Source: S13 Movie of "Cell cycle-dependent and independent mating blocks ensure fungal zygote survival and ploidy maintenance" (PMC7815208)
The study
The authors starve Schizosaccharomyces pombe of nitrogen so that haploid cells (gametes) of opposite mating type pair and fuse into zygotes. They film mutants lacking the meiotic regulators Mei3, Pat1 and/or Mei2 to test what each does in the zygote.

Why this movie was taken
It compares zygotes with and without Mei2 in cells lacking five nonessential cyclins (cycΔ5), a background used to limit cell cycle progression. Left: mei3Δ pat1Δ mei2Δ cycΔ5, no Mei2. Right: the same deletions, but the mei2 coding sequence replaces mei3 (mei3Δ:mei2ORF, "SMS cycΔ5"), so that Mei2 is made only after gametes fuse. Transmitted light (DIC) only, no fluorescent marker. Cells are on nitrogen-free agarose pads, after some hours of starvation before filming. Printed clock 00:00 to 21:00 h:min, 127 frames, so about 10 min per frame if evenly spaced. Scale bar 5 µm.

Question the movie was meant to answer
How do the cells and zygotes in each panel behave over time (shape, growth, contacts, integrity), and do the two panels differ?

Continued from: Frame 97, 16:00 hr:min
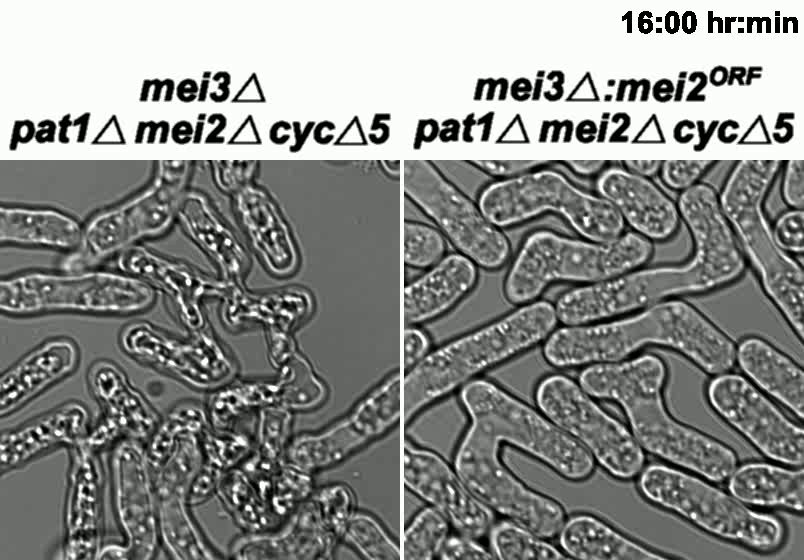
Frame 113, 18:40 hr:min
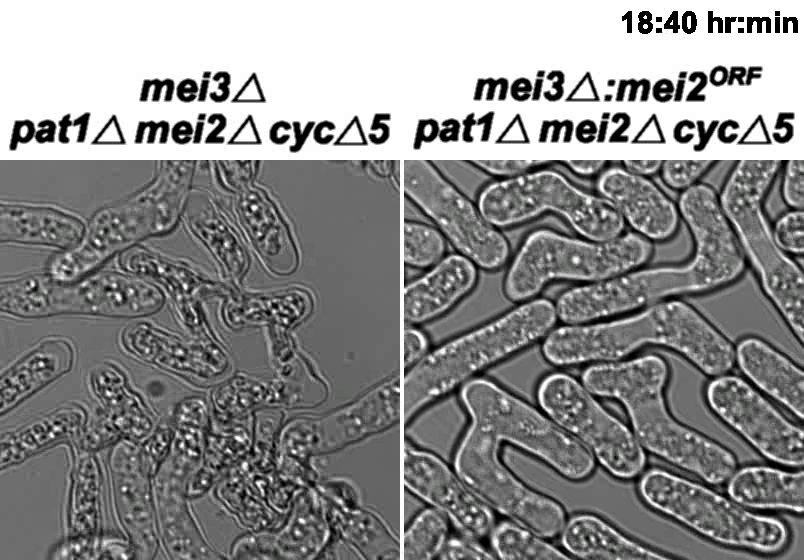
The mating outcome is largely settled: I see no clear new lysis or confirmed fusion on the left over these 160 minutes, and the right-hand zygotes stay arrested.

Sharper focus at 18:40 settles the left-hand knob. The bent cell's lower end is an intact, rounded tip, narrower than its body and lying against the left-edge cells, so it was a mating-type projection out of focus rather than a leak. The long cell below advances its tip by about 1 µm between 16:00 and 18:30, at matched focus, so this is real growth but slower than the roughly 0.75 µm per hour it kept from 08:00 to 15:00. The cell between the dead side-by-side arms also stays full, its tip pressed up against their remains. These gametes are still polarized but slowing, perhaps because starved cells have few reserves and most nearby partners are dead.

In the lysed cells, granular remnants lie shrunken inside surviving wall outlines, as expected when turgor is lost through a local breach rather than by general wall digestion. The pale lobe at the fifth partner's corner is bounded by a thin, smooth outline, favouring an emptied wall pocket.

Right-hand zygotes show no spores or projections, even in the different focal plane at 17:20, so Mei2's mating block still lacks visible sporulation.

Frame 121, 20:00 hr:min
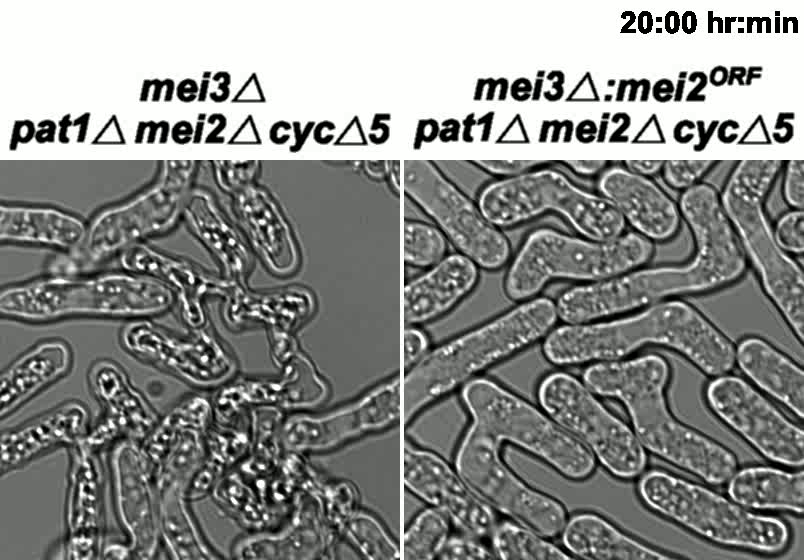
The long unmated gamete near the left edge is still growing, slowly, at its narrowed tip. From 18:50 to 20:00 the tip creeps forward by a fraction of a cell width at matched focus, so the slow growth continues. It advances toward the wrinkled remains of the dead syncytium, not toward a living partner. One guess is that its polarity site stays fixed on the old direction of the pheromone signal; weak growth without a local cue is the alternative. Either way, nearly a day of starvation has not exhausted this cell's capacity for polarized wall growth.

I see no new lysis or fusion on the left, and the starker granules in the dead cells come from the focus shift at 18:50.

Right-hand zygotes keep their turgid outlines, with no projections or spores. General exhaustion on the pad is an unlikely reason for their quiet, because an unmated gamete on the same side has lengthened its projection by about 2.5 µm since 05:30, at a crawl in recent hours, while a zygote outline measured nearby has not moved. Fusion state, rather than the field or strain, separates the two, which leaves Mei2 the better explanation.

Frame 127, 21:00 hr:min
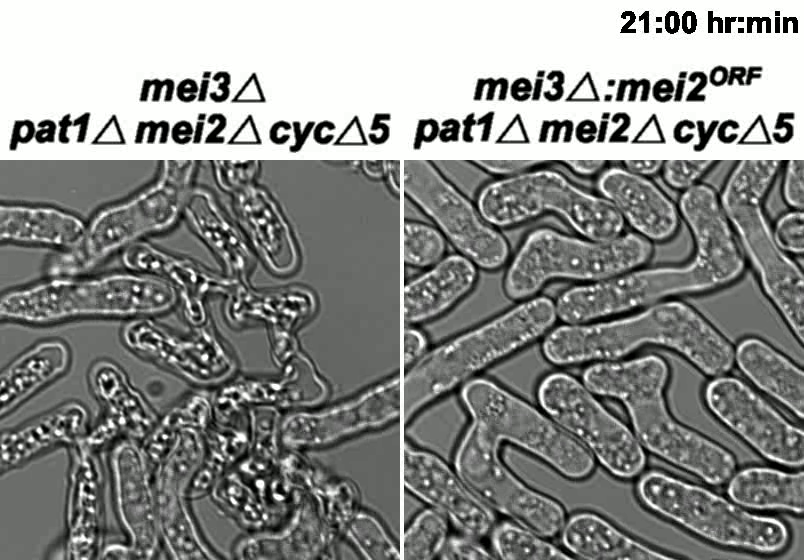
The gametes and zygotes end as they have been for hours, with no clear new lysis, fusion or spores. The unmated left-edge gamete still creeps forward at its tip toward the dead syncytium, so polarized growth without Mei2 continues to the end of filming.

Granules give a useful check on viability. In the right-hand zygotes they rearrange from frame to frame, as expected of fluid, living cytoplasm, whereas in the burst left-hand cells they stay essentially fixed. The right-hand zygotes are therefore quiet but not dead, with smooth, turgid outlines some 18 hours after the first fusions.

Overall, zygotes without Mei2 regrew, probably took in extra partners and often lysed, while those expressing it after fusion stopped mating and survived. That fits Mei2 ending gamete behaviour separately from completing sporulation, which never becomes visible here. DIC cannot show whether meiosis began, and one field per strain, with different cell packing, limits the comparison.

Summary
Starved fission yeast gametes grow toward a partner by pheromone, locally digest the walls between them and fuse. Here only the right-hand strain should then make Mei2. Early on, left-hand and right-hand cells complete a last division (by 01:20). Right-hand gametes fuse by 02:50 and left-hand gametes by 04:10, so both strains can mate.

The fates then part. Left-hand zygotes without Mei2 keep behaving like gametes. One probably takes in a third cell by 05:00, regrows from 06:30, and probably adds a fourth and fifth cell through new bridges (from 08:50 and by 10:30). Joined cells burst repeatedly: near 05:10 (a pair whose fusion is uncertain), 06:00, 07:10, 10:20 (after a partial, survived shrinkage at 08:10), 12:20–12:40 and 14:30–15:00. Joined arms collapse together or in close succession, consistent with shared cytoplasm.

Right-hand zygotes keep smooth, bent outlines to 21:00, without projections, lysis or visible spores, while unfused gametes beside them still grow projections. Mei2 probably ends mating growth and wall digestion after fusion, which would protect the zygote.

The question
The two panels differ clearly in behaviour. The movie answers the descriptive question well, and the role of Mei2 partly. Left-hand zygotes regrow, contact further cells and often burst: 05:00 shows joined cells with gametes at their fusion sites, 09:40 the branched zygote and dead cells, and 15:10 and 21:00 the wrinkled remains. Right-hand zygotes look nearly the same from 05:00 to 21:00, while another pair near them finishes fusing by 09:40.

This fits Mei2 blocking re-mating even with limited cyclins. In another movie of the study, zygotes of the same two genotypes differ likewise, and the polarity marker Scd2 fades after fusion only in those making Mei2. Extra fusions here are judged from lost walls in DIC, so cytoplasmic mixing is inferred. One field per strain, with different packing and unmarked mating types, cannot give frequencies or exclude geometry. Meiotic entry is not visible, and absent spores say little, because these cyclin losses alone leave most zygotes with no spore or only one (PMC4411289).

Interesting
1. Left-hand gametes grow late toward lysed cells: the left-edge cell creeps on to 21:00, a right-side cell reaches the dead cluster between 09:40 and 15:10, and another grows up between the arms of the zygote that died at 07:10. Pheromone or nutrients from lysed cells could sustain them. The growth is fairly certain, the cause is not. Test with a polarity marker and pheromone-receptor mutants, or by laser-lysing neighbours.

2. The right-hand panel holds its own control. One unfused gamete lengthens its projection by about 6 µm over the movie, and another, probably a single cell, sends a bent projection past a zygote from 05:00, while zygotes stay still. Two sisters that separated at 01:20 fuse with each other by 09:40, so the strain probably switches mating type. This strengthens the Mei2 reading, though other gametes stay quiet and numbers are small. Test with mating-type-specific fluorophores and a pheromone-response reporter.

3. A zygote can be breached and survive for a while. All three arms of one left-hand zygote turned coarse in one frame at 08:10, with one arm about a tenth narrower, recovered their fine texture, then died at 10:20. The five-cell zygote also collapsed unevenly, starting near its newest join at 12:20. Small leaks may reseal until a later attempt reopens them. Test with cytosolic GFP, a membrane dye and tagged fusion glucanases, imaged every few seconds.

